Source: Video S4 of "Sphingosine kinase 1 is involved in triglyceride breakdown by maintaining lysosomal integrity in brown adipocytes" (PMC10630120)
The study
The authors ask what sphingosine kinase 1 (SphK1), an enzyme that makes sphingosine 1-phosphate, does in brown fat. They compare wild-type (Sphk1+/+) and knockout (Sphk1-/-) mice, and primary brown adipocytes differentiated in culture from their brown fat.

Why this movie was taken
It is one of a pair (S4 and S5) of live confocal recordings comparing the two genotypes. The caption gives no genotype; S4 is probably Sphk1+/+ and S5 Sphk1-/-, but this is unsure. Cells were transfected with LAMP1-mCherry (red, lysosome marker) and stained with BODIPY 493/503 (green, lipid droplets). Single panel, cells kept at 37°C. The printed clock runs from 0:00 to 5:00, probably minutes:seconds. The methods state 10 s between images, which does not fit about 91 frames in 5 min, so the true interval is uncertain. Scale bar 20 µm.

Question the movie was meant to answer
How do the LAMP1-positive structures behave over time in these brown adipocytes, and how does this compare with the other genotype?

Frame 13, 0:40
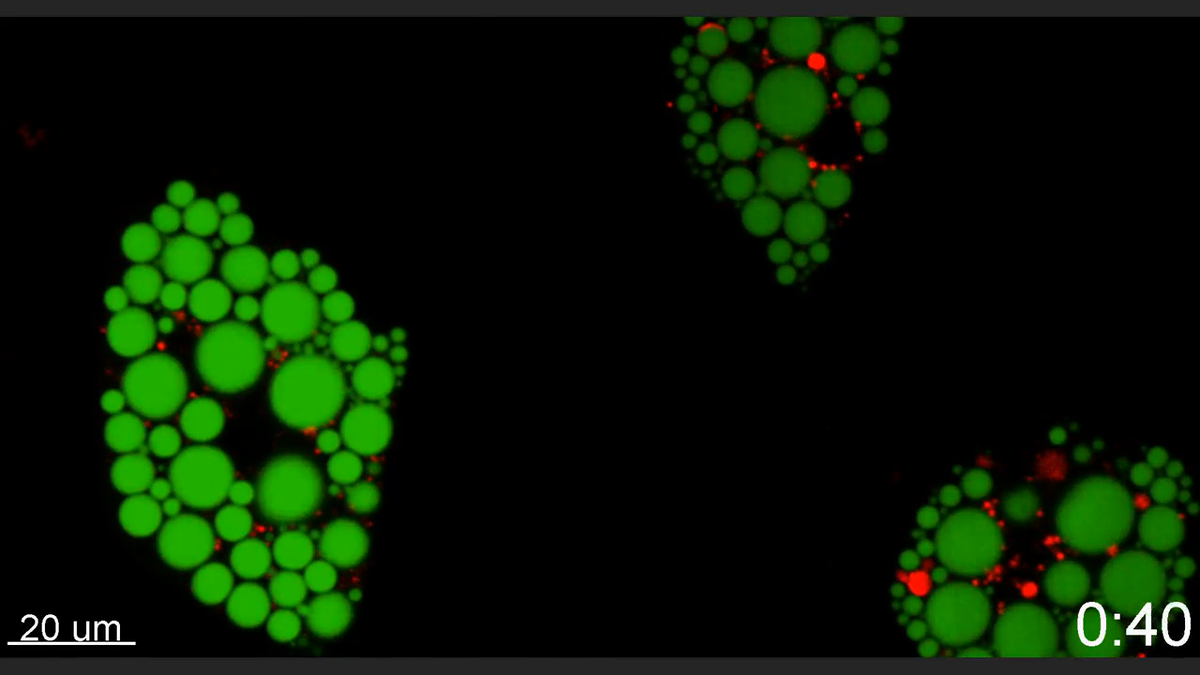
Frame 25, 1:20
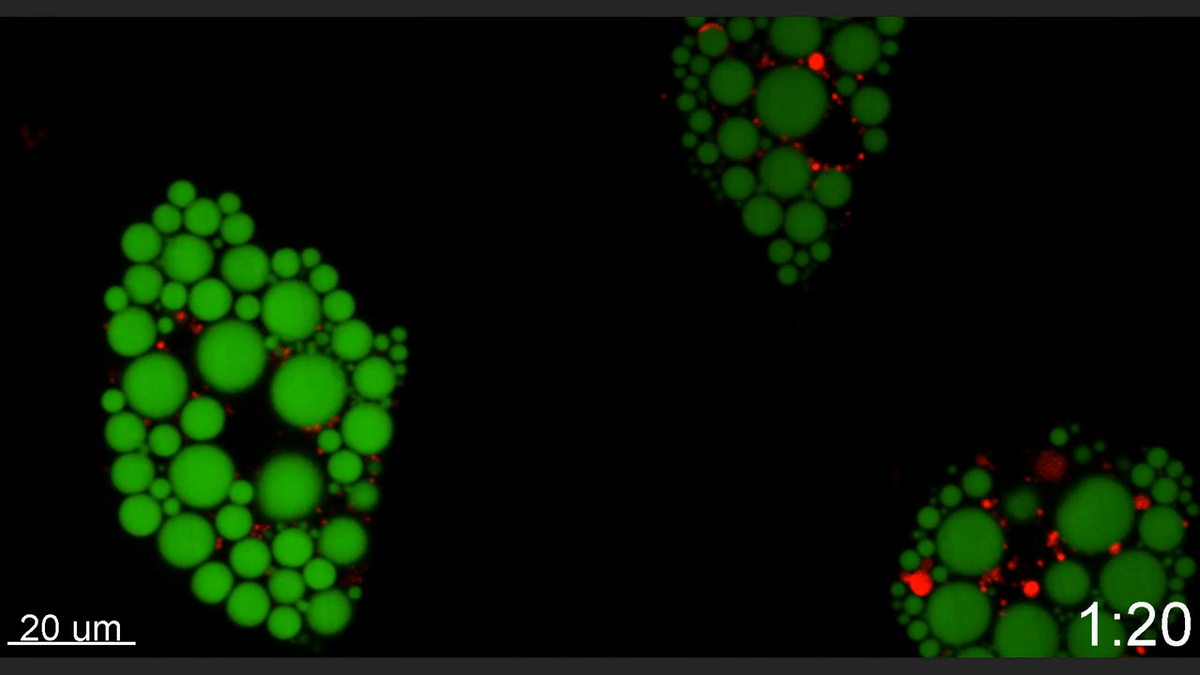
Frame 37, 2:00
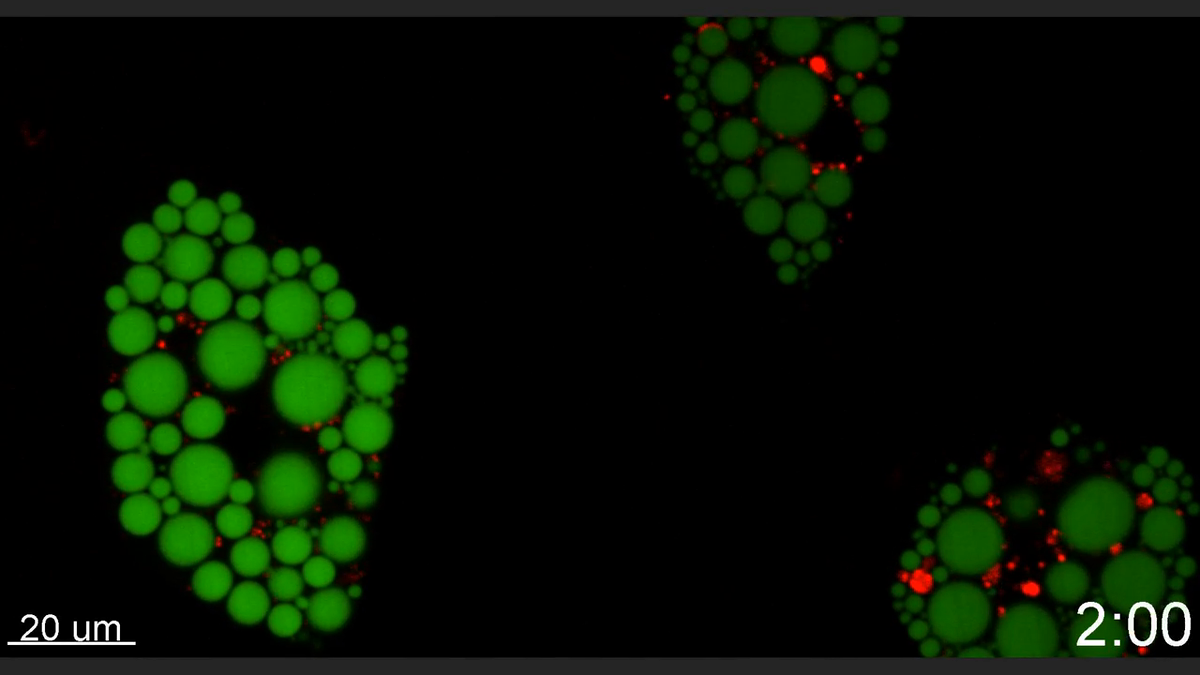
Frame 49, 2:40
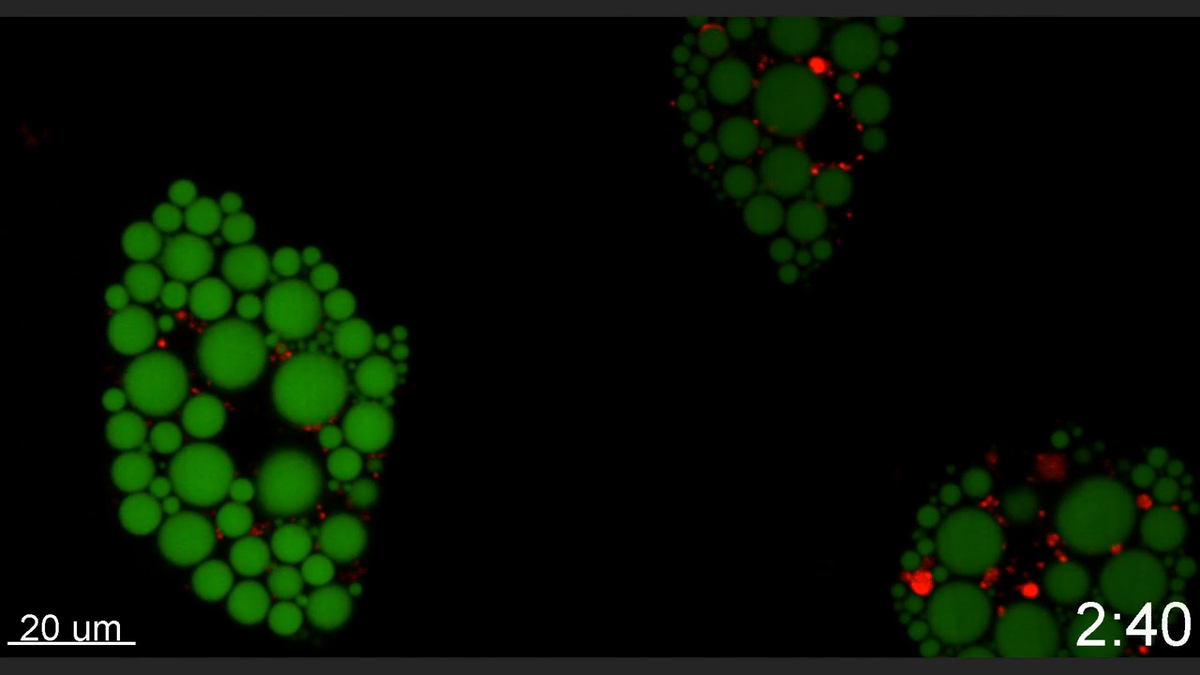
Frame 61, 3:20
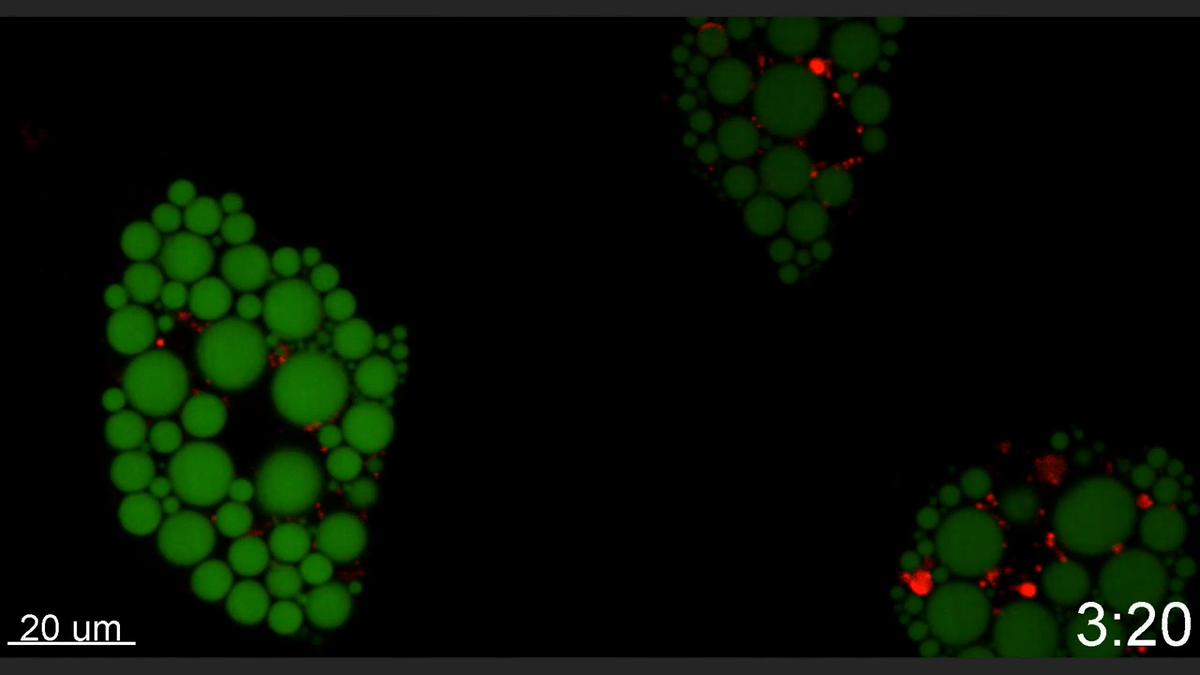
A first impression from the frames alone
A LAMP1-ringed small droplet loses its BODIPY within about half a minute, and the LAMP1 puncta close over its place. Seen: LAMP1 puncta surround a weakly BODIPY-stained droplet less than 2 µm wide from about 0:40, with the clearest ring near 3:20. Its BODIPY drops to background between about 3:26 and 4:00, while adjacent small droplets keep their brightness relative to a large one. The puncta compact over the site by 4:00 and open again by 4:40 with no droplet inside. Known: lysosomes can contact droplets directly and degrade lipid delivered by autophagy. Inference: this could be a live droplet uptake or lysosomal digestion event. Cytosolic lipolysis, fusion with a neighbour, quenching or displacement in depth would look the same. Minutes of company followed by a fast loss is the most specific lysosome–droplet event in the movie.

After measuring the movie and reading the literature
Lysosome-flanked fat droplet fades, probably leaving focus
One tiny fat droplet partly surrounded by lysosomes fades out of a live brown fat cell, but it had already dimmed and come back in step with field-wide focus changes, so it more likely moved out of the imaged plane than was digested, although a recording at one depth cannot prove it.

Limits first: this is one droplet, filmed at one depth, with no acidity, autophagy or droplet-coat marker. A test of whether it blurred or shrank failed. The cause is inferred.

What is seen: a droplet about 1.5 µm wide lies between two large droplets, bordered by LAMP1 puncta in an open C rather than a closed ring. Relative to a large droplet its brightness falls from 0.52 at frame 61 to 0.31 near 72 and 0.17 at the end. Its spot contrast is gone by about frame 70. It is unusual: of 26 isolated small droplets in three cells it is the only one lost, 1 of 12 in its own cell. The first reader's core observation stands, but the droplet is present from the start and overall brightness declines to the end.

Its history argues against digestion. The contrast dipped in frames 31-39 and then exceeded its earlier value in frames 50-61 (0.13, 0.09, 0.20). Before the loss, its brightness followed a focus index from other droplets in its cell (r=0.65) and from a separate cell (r=0.57). The index then falls through the loss. In its own cell, both droplets with the clearly opposite sign gained contrast, and without the finding the sign-change relation is -0.74 (p=0.01) for the separate cell's index but only -0.49 (p=0.13) for its own.

Evidence against my reading: the three other droplets in its cell sharing its sign barely faded (0.89-0.96). The focus slope predicts only half of the early drop and two thirds of the final one. Haze-corrected correlations are weaker (0.50 and 0.38, neither significant), and 169 of 243 bright spots also follow the index. Shared drift alone is therefore insufficient; extra local axial movement must be assumed, or merging with the touching droplet, which brightened.

In four other movies no clear ringed loss was found. Raw automated rates were 9/59 ringed and 107/1358 without red, which leans against me, but the six S1 hits viewed were haze or droplets beside LAMP1 and three hits were not viewed.

The source paper uses these movies for lysosome mobility; Figs 3, 5, S4 and S7 plot no such event. The nearest paper opened, PMC11124685, shows LAMP1 lysosomes engulfing droplets in hepatocytes with inhibitor and reporter evidence.

Verdict: a real fade, most likely a droplet leaving the optical section (about 60%); digestion is unsupported (about 8%) but not excluded.

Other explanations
1. Fusion with, or lipid transfer to, the touching brighter droplet, about 15%. For: neighbour's summed green rises 122 to 136 while the pocket falls 53 to 26 (frames 61-76); it reaches 0.96 by frame 91. Against: similar opposite swings came earlier without loss (Spearman -0.46; detrended -0.36, shift check 0.125, not significant); fitted radius noisy, no step.
2. Lateral movement beneath the neighbour or puncta, about 10%. For: tracked position moves from y 352 to 347.
3. Lysosomal uptake or digestion, about 8%. For: minutes of LAMP1 flanking; the loss is unique among 26 isolated droplets. Against: reversible dip, open C shape, no LAMP1 step.
4. Cytosolic lipolysis, dye loss or other, about 7%. Against simple bleaching: adjacent droplets keep relative brightness.

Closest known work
Nearest: PMC11124685 (opened): LAMP1 lysosomes engulf droplets in hepatocytes, shown with a lysosomal-lipase inhibitor and lipophagy reporter. Same idea; here there is no inhibitor, reporter or proof of engulfment. Nothing established remains as new; only an unproven brown-adipocyte candidate.
PMC11764314 (opened): review crediting Schulze 2020 with microlipophagy in hepatocytes; no adipocyte in its animal table as retrieved.
PMC7595579 (opened): LAMP1/LC3 lysosomes concentrated at small droplets in human adipocytes; no loss event in passages read.
PMC11910232 (opened): adipocyte lysosomal acid lipase supports lipolysis; no single-droplet movie in passages read.
PMC12642657 (opened, a check, one passage): HRS in hepatocyte microlipophagy.
PMC3920962 (abstract only): droplet-lysosome colocalisation in nutrient-restricted adipocytes.

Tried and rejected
Census 1 broke large-droplet tracks (348/721 'vanish'). Census 2 missed the finding, so its 0/11 ringed does not count. Census 3 recovers it, but clock digits distort the lower-right cell. Rim index and raw linear prediction: bleaching/clipping trends; raw pre-loss r for the area index only 0.33 there and 0.42 in a check. Neighbour profile fits and droplet Gaussian widths unstable. Control s3 in a check mis-centred; s1, s2, n1, n2 negative as cited earlier, but hand-picked, so replaced by the automatic set of a check. The edge droplet (495,363; 1.00 to 0.40) fades without a full ring, though puncta lie nearby.

